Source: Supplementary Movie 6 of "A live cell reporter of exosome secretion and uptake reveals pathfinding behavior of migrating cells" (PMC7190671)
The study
The authors build brighter, stable fluorescent versions of CD63, a membrane protein enriched in exosomes and in the multivesicular bodies (MVBs) that release them, and use them to follow exosomes in living cells.

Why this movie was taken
It tests the two-colour reporter, pHluo_M153R-CD63-mScarlet, stably expressed in human HT1080 fibrosarcoma cells on fibronectin-coated glass. pHluorin (green) sits on the lumenal/extracellular side; it is nearly dark at acidic pH, as inside MVBs, and fluoresces at neutral pH, as outside the cell. mScarlet (shown magenta) is on the cytosolic tail and does not depend on pH. Overlap appears white. CD63 is also present in the plasma membrane. One merged panel, live confocal imaging, one frame every 10 s; the printed clock (min:s) runs from 00:00 to 59:40. The white rectangle, placed across the leading edge, marks the region used for a kymograph. Scale bar 50 µm.

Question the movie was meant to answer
Where do CD63-carrying compartments move in a migrating cell, and where and when do the green and magenta signals change, inside the cell and at its edges?

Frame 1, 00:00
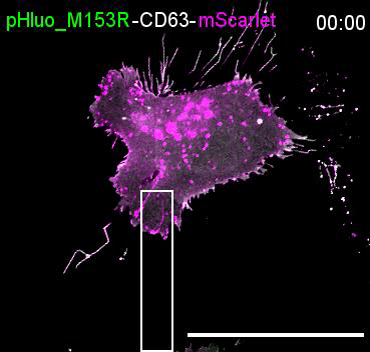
This HT1080 fibrosarcoma cell carries CD63 in two main pools: late endosomes and MVBs, and the plasma membrane. The reporter separates them by pH. V-ATPase keeps the MVB lumen acidic, quenching pHluorin while cytosolic mScarlet stays bright; when an MVB fuses with the plasma membrane, its lumen meets neutral medium, pHluorin lights up and the intralumenal vesicles leave as exosomes. The experiment asks where these compartments travel as the cell migrates, and where pHluorin is unmasked.

At the start, most CD63 compartments are acidic: mScarlet-only vesicles crowd the cell centre, probably around the nucleus, and others are scattered to the periphery. Several have already reached the tip of the small protrusion in the kymograph region, and mScarlet-rich linear structures lead toward it, perhaps tubules or vesicles lined up on microtubules. The surface and its spikes carry both signals, as expected for CD63 facing the medium. A few intracellular spots also show both, so they are probably near neutral, or lie at the surface.

The cell has moved or reshaped before filming: fibres extend from and beyond its concave upper edge, and dual-signal threads and dots lie on the fibronectin. These are probably retraction fibres and shed membrane, possibly with exosomes; one frame cannot separate them.

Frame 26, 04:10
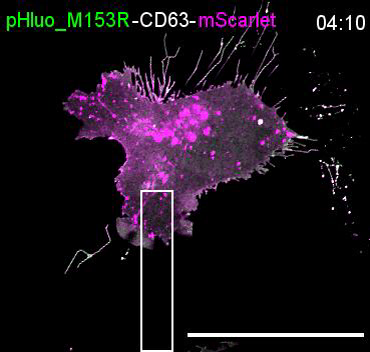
The cell is now pushing out new membrane at two fronts, and acidic CD63 compartments are following it. At the side lobe, a thin sheet appears from about 01:20, in patches that look detached at first, probably because the membrane between them arches out of the confocal plane. By 04:10 the patches have merged into a lobe reaching about 7 µm further, and mScarlet-only vesicles have entered it, so protrusion, probably actin-driven, leads and the vesicles follow. At the kymograph tip, broad sheets spread on both sides after 03:30; they carry surface CD63 but are still nearly free of vesicles.

mScarlet-rich lines toward both fronts appear, shift and vanish within tens of seconds. Their smooth continuity favours endosomal tubules, probably pulled along microtubules, over rows of vesicles.

The opposite edge retreats slightly, exposing more of its fibres and supporting their identity as retraction fibres. No clear pHluorin burst marks a fusion; the persistent dual-signal spot is too long-lived to be a simple one.

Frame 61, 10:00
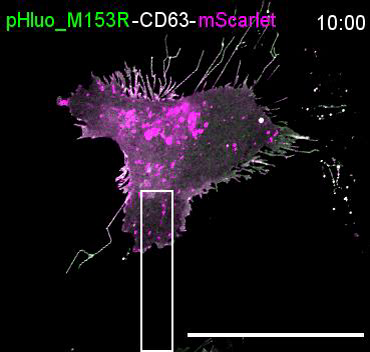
The cell has swung from spreading to partial retraction, and little of its new membrane becomes lasting advance. The broad sheets beside the kymograph tip are gone by 05:10, while the tip itself creeps forward only 1–2 µm. The sheets probably failed to form stable adhesions. Acidic CD63 carriers still enter this protrusion: mScarlet-only spots and short lines recur along its length, and some gather at its edge around 09:00, so delivery continues with little net advance.

The side lobe narrows as its upper margin retreats, leaving fibres, and ends with an mScarlet-rich knob at its tip. At the opposite tail, the acidic vesicles shift roughly 6 µm inward while dual-signal fibres stay outside, so surface CD63 stays behind as the organelles withdraw. These fibres look relatively richer in pHluorin, but detached deposits far from the cell shift the same way, losing about 40% of their mScarlet and under 20% of their pHluorin, so bleaching explains part of the change.

By 08:00 a thread joins the cell to a previously separate branched fibre; filopodial contact or a change in focus could explain it. The dual-signal spot persists, and no clear fusion burst appears.

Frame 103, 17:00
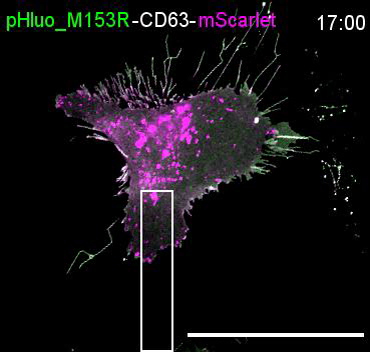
The cell is moving its larger acidic endosomes toward the kymograph protrusion while it thins the other two arms. At 10:00 the large mScarlet-only compartments sit mostly in the central cluster. From about 13:30 more of them fill the region between it and the protrusion, and by 17:00 a clump has entered the protrusion's base. Microtubule motors probably carry them, though cytoplasm drawn from the narrowing side lobe could help. The tip, edged with smaller acidic vesicles, has gained about 3 µm.

The side lobe becomes a thin arm as its lower margin withdraws, leaving fibres. At the tail, a thin sheet remains beyond the withdrawn body, nearly free of acidic carriers. It shifts toward pHluorin more than detached deposits do, so it probably holds mainly surface CD63, beyond any bleaching effect.

The thread to the branched fibre is not lost for good: it swivels with the cell, detaches by 16:00 and nearly reaches the margin again at 17:00, as expected of a flexible fibre end. The persistent dual-signal spot now lies at the retreating margin.

A possible fusion appears at about 16:00, just inside the concave upper margin: a pHluorin dot switches on within 10–20 s, with little change in mScarlet, and stays in place through 17:00. Exosomes trapped beneath the cell would look like this, but so would a surface membrane fold.

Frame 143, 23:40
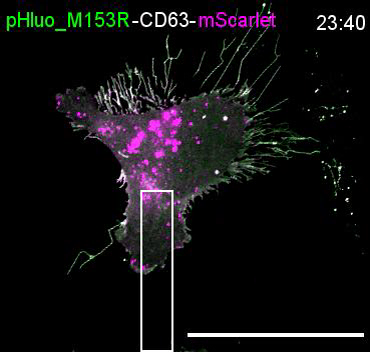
The cell is now pulling in its tail while the kymograph protrusion creeps forward, so its overall polarity is firming up. The tail body withdraws about 5 µm, and its pHluorin-rich sheet breaks up into branched fibres, mostly between 19:10 and 22:30. Adhesions probably hold surface CD63 membrane on the fibronectin while contractility draws in the body. The protrusion tip gains roughly 3 µm, and a small pHluorin-rich lobe on its flank newly meets the branched fibre. The side arm's upper margin recedes further, exposing more fibres.

The larger acidic endosomes do not follow the tip. The clump at the protrusion's base stalls, then gives way to smaller spots by 23:40, through dispersal or leaving focus; only small mScarlet-only carriers reach the edge.

The persistent dual-signal spot leaves the tail margin after 18:00 and moves several micrometres inward by 20:00, which suggests uptake. It then vanishes from one frame to the next. Two such spots switch on at 20:50–21:00, one about 4 µm from where the first was lost, the other nearer the lower tail margin. Both signals disappear and return together, as expected of compartments leaving and entering focus; a fusion would change pHluorin and leave mScarlet. Both remain at 23:40 with stable pHluorin, so they are near neutral.

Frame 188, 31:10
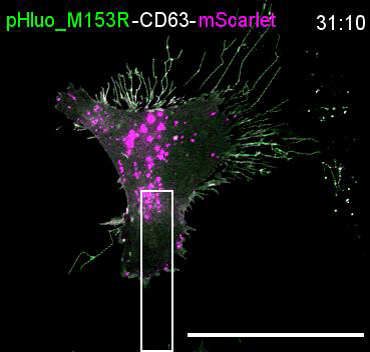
The cell is pulling in its tail again while acidic CD63 endosomes repopulate the kymograph protrusion. The tail margin barely moves until about 28:40, then retreats roughly 5 µm, with its long retraction fibres staying in place; this delay suggests contractile tension building until some adhesions let go. The tip gains only about 2 µm. mScarlet-only compartments refill its base from about 25:00 and by 31:10 reach about 5 µm deeper. Small carriers still reach the edge.

Both dual-signal spots in the tail now acidify. The upper one travels about 15 µm inward, and from about 27:00 its pHluorin falls to roughly a third by 31:10 while its mScarlet holds steady. The lower one reaches the tail margin, flickers, and between about 28:20 and 28:50 goes from dual-signal to mScarlet-only close to the same place, though it mingles there with other acidic vesicles. Bleaching would do the opposite, since mScarlet fades faster, so V-ATPase is probably acidifying internalised CD63 membrane or exosomes. This is the reverse of a fusion signal.

The protrusion also gathers material from the glass. A dual-signal deposit that has lain still beside it since filming began is met by its flank at about 27:30 and dragged about 5 µm rearward by 31:10, still at the margin.

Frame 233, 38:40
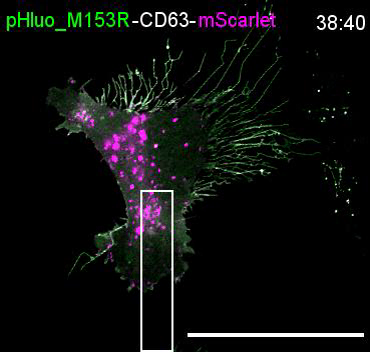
The cell is shifting its body and acidic CD63 endosomes away from the tail and toward the two opposite arms. The tail margin withdraws about 7 µm, mostly after 33:40, leaving more retraction fibres. Meanwhile, the central mScarlet-only cluster moves roughly 4 µm the same way, probably carried with the contracting cell body. The clump in the kymograph protrusion reaches about 4 µm deeper, behind a tip that gains about 3 µm.

The cell also spreads sideways. From about 35:20 a surface-CD63 lobe reaches the branched fibre and spreads along it, and small acidic carriers lie beside it by 38:40; the fibre may serve as an adhesive track. The side arm's tip also fans out again, while its vesicles gather at its base.

The protrusion appears to take up the deposit it picked up. From about 33:40 the dual-signal dot leaves its flank and runs about 14 µm toward the cell body in about a minute, at 0.2–0.3 µm/s. That speed favours motor transport in an endocytic carrier, though movement along the surface is not excluded. It keeps both signals to about 35:00, then both fade together, so it probably left focus before any acidification could be seen.

The spot that moved in from the tail keeps its mScarlet but only about a third of its earlier relative pHluorin, so its acidification is partial but lasting. Persistent dual-signal beads stand out on fibres; they could be migrasome-like swellings or bunched membrane.

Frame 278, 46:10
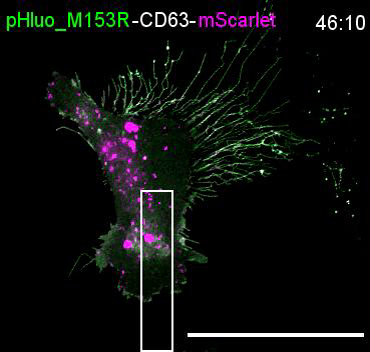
The cell keeps drawing its body away from the tail while its acidic CD63 endosomes move deeper into the kymograph protrusion and gather into fewer, larger masses. The tail margin withdraws about 4 µm, leaving its fibres in place, and the protrusion tip gains about 3 µm. The clump advances roughly 8 µm, faster than the tip, so active transport probably adds to bulk flow. Its many mScarlet-only spots give way to two large ones by 45:00–46:10, and the upper group of the cell body also compacts; endosome fusion or tight clustering would look alike here.

Around the clump, a dual-signal haze travels with it, perhaps near-neutral recycling or Golgi-derived membranes, or simply thicker cytoplasm. At the clump's forward side a dual-signal dot brightens at about 42:40; its pHluorin nearly doubles within about 40 s, then declines over the next 3 min. An MVB fusing with the membrane below it could do this: in HeLa cells CD63-pHluorin fusion signals last 107 s on average (PMC5839777). The dot drifts slightly among crowded vesicles and its mScarlet also rises, so a near-neutral carrier entering focus is equally possible.

The front flanks are unstable: the lobe along the branched fibre broadens, while the opposite one appears, shrinks, regrows and collapses to a spike. The side arm fans out by 42:20, then small acidic carriers reach its tip.

The spot that moved in from the tail stays mScarlet-rich with weak pHluorin, so its partial acidification has lasted.

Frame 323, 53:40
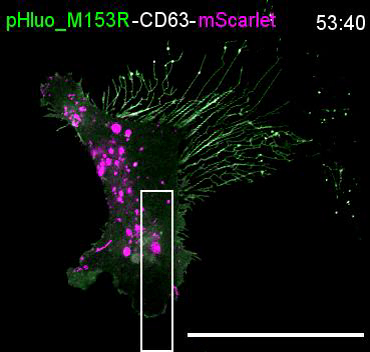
The cell is now advancing at its front while splitting that front in two, and acidic CD63 carriers enter the new branch. The protrusion tip gains about 5 µm, ahead of the large endosomes, which move only about 2 µm; leading-edge growth no longer tracks their transport. The tail margin withdraws another 3–4 µm, leaving its fibres in place.

The lobe along the branched fibre lengthens into a stalk with a paddle-like end. The fibre's outer arms are gone by about 51:50, even where no lobe covers them, while the tail fibres remain visible, so the cell has probably pulled in or detached this one. mScarlet-only carriers enter the lobe by 48:40, and at 53:40 a smooth line about 5 µm long lies in the stalk, probably a tubule travelling along a microtubule. Small carriers also collect in the side arm, whose tip fans out again.

Near the front, a pale dual-signal rounded body appears to change identity. Between about 47:40 and 49:10 its mScarlet roughly doubles, and by 50:30 most of its pHluorin is gone, leaving a large mScarlet-only mass. Acidic endosomes joining a near-neutral vacuole that then acidifies would explain this, though overlap could contribute. The large mass behind it dwindles to smaller spots soon afterwards.

A dual-signal dot beside this body at 50:00 may be the one that settles about 3 µm rearward by 50:50 and then stays fixed, perhaps surface or trapped material. Neither change is a clear fusion.

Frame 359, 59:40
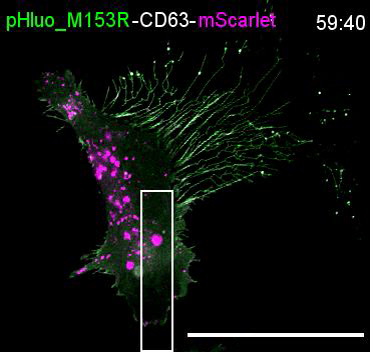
The cell resolves its split front by abandoning the branch along the fibre and keeping the main protrusion. The branch's paddle shrinks by 54:40 and is gone by 55:40; by 59:40 a thin spike remains, packed with mScarlet-only carriers, so their arrival did not stabilise it. The withdrawn paddle uncovers no fibre beneath it, which supports removal of the fibre over simple covering. The main tip gains about 2 µm, with small acidic carriers at its edge, while the upper tail margin withdraws about 3 µm, leaving its fibres behind.

Front endosomes do not move as a unit: one large mass shifts 2–3 µm rearward while another advances roughly 4 µm, favouring individual motor-driven transport over bulk flow alone. A row of separate vesicles lies behind them at 59:40, perhaps sharing a microtubule. Near the tail, two large compartments meet by 54:40, look like one by 56:40, then dim, probably by leaving focus.

Of the pale dual-signal bodies, one fades by about 56:10, while the other stays pHluorin-positive beside the advancing endosome to the end, so close contact with an acidic endosome does not by itself acidify it. The small fixed dot also persists as the large endosome slides past, as expected if it is held at the substrate or surface. No sustained pHluorin burst appears at either edge, so these frames show CD63 delivery to the edges but do not establish exosome release there.

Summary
The cell advances by extending one protrusion while its tail withdraws, and it keeps CD63 in two pools that behave differently. Acidic late endosomes and MVBs, where pHluorin is quenched, travel inside the cell; surface CD63 spreads into new membrane and stays behind on retraction fibres. Some dual-signal material moves between them, losing pHluorin inside the cell.

Early spreading (01:20–04:10) largely collapses by 10:00. Polarity then firms up: by 59:40 the main tip has gained roughly 25 µm and the tail margin has withdrawn about 30 µm, leaving a fan of fibres. Larger acidic endosomes first enter the protrusion's base around 17:00, partly disperse, refill it by 31:10 and form large masses near the front by 46:10. Small carriers reach the edges throughout. Their linear tracks and independent movements favour motor transport, probably along microtubules, added to bulk flow. A side branch grows along an existing fibre, receives acidic carriers from 48:40, and collapses by 55:40, so delivery alone did not stabilise it.

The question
Partly answered. For movement, the evidence is clear: acidic compartments leave the tail and redistribute toward the main protrusion and side arm (00:00, 31:10, 46:10, 59:40), with small carriers at the edges.

For signal change, the clearest events are losses of pHluorin inside the cell. Two dual-signal spots near the tail lose pHluorin while keeping mScarlet: one falls to about a third between about 27:00 and 31:10 and stays low; the other becomes mScarlet-only at 28:20–28:50. A pale vacuole near the front appears to do the same by 50:30. Because mScarlet bleaches faster, bleaching cannot explain these losses; acidification probably does. The general drift of surface, fibres and detached deposits toward pHluorin reflects largely that bleaching, although the thin tail sheet (17:00) exceeds it.

Across the 10 s series no unambiguous fusion burst appears at the edge. pHluorin dots that switch on at about 16:00, inside the upper margin, and at 42:40, beside the front endosomes, are candidates, but neither is proven. The movie therefore shows delivery to the leading edge; it does not by itself fix where exosomes are released. TIRF imaging of the basal membrane would.

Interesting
1. The cell picks up material lying on the glass. A dual-signal deposit that is still until about 27:30 is met by the protrusion's flank, dragged rearward and, from 33:40, carried about 14 µm toward the cell body in about a minute. Another movie of this study shows filopodia meeting deposits that enter the cell and lose pHluorin. Confidence is high that it moves, moderate that it is internalised, since it fades in both signals before acidifying; 3D imaging with endocytosis or V-ATPase blocked would test it.

2. Older fibres acquire dual-signal beads, mainly toward their outer ends (46:10, 59:40), while newly exposed fibres look smoother. They could be migrasomes, membrane beading or attached exosomes. Confidence is high that beads appear, low on identity; TSPAN4 labelling and correlative electron microscopy would help.

3. The branched fibre disappears after a lobe spreads along it: its outer arms are gone by 51:50 and none is uncovered when the branch withdraws by 55:40, although tail fibres stay visible. The cell probably pulls it in or detaches it. Confidence is moderate for removal, low for uptake; fibres from cells with a different label would separate these.

4. Acidic endosomes increasingly lie on the forward side of a vesicle-poor region, probably the nucleus (46:10, 59:40). The cell may orient its endosomes with the microtubule-organising centre. Confidence is moderate; nuclear and centrosome labels would test it.

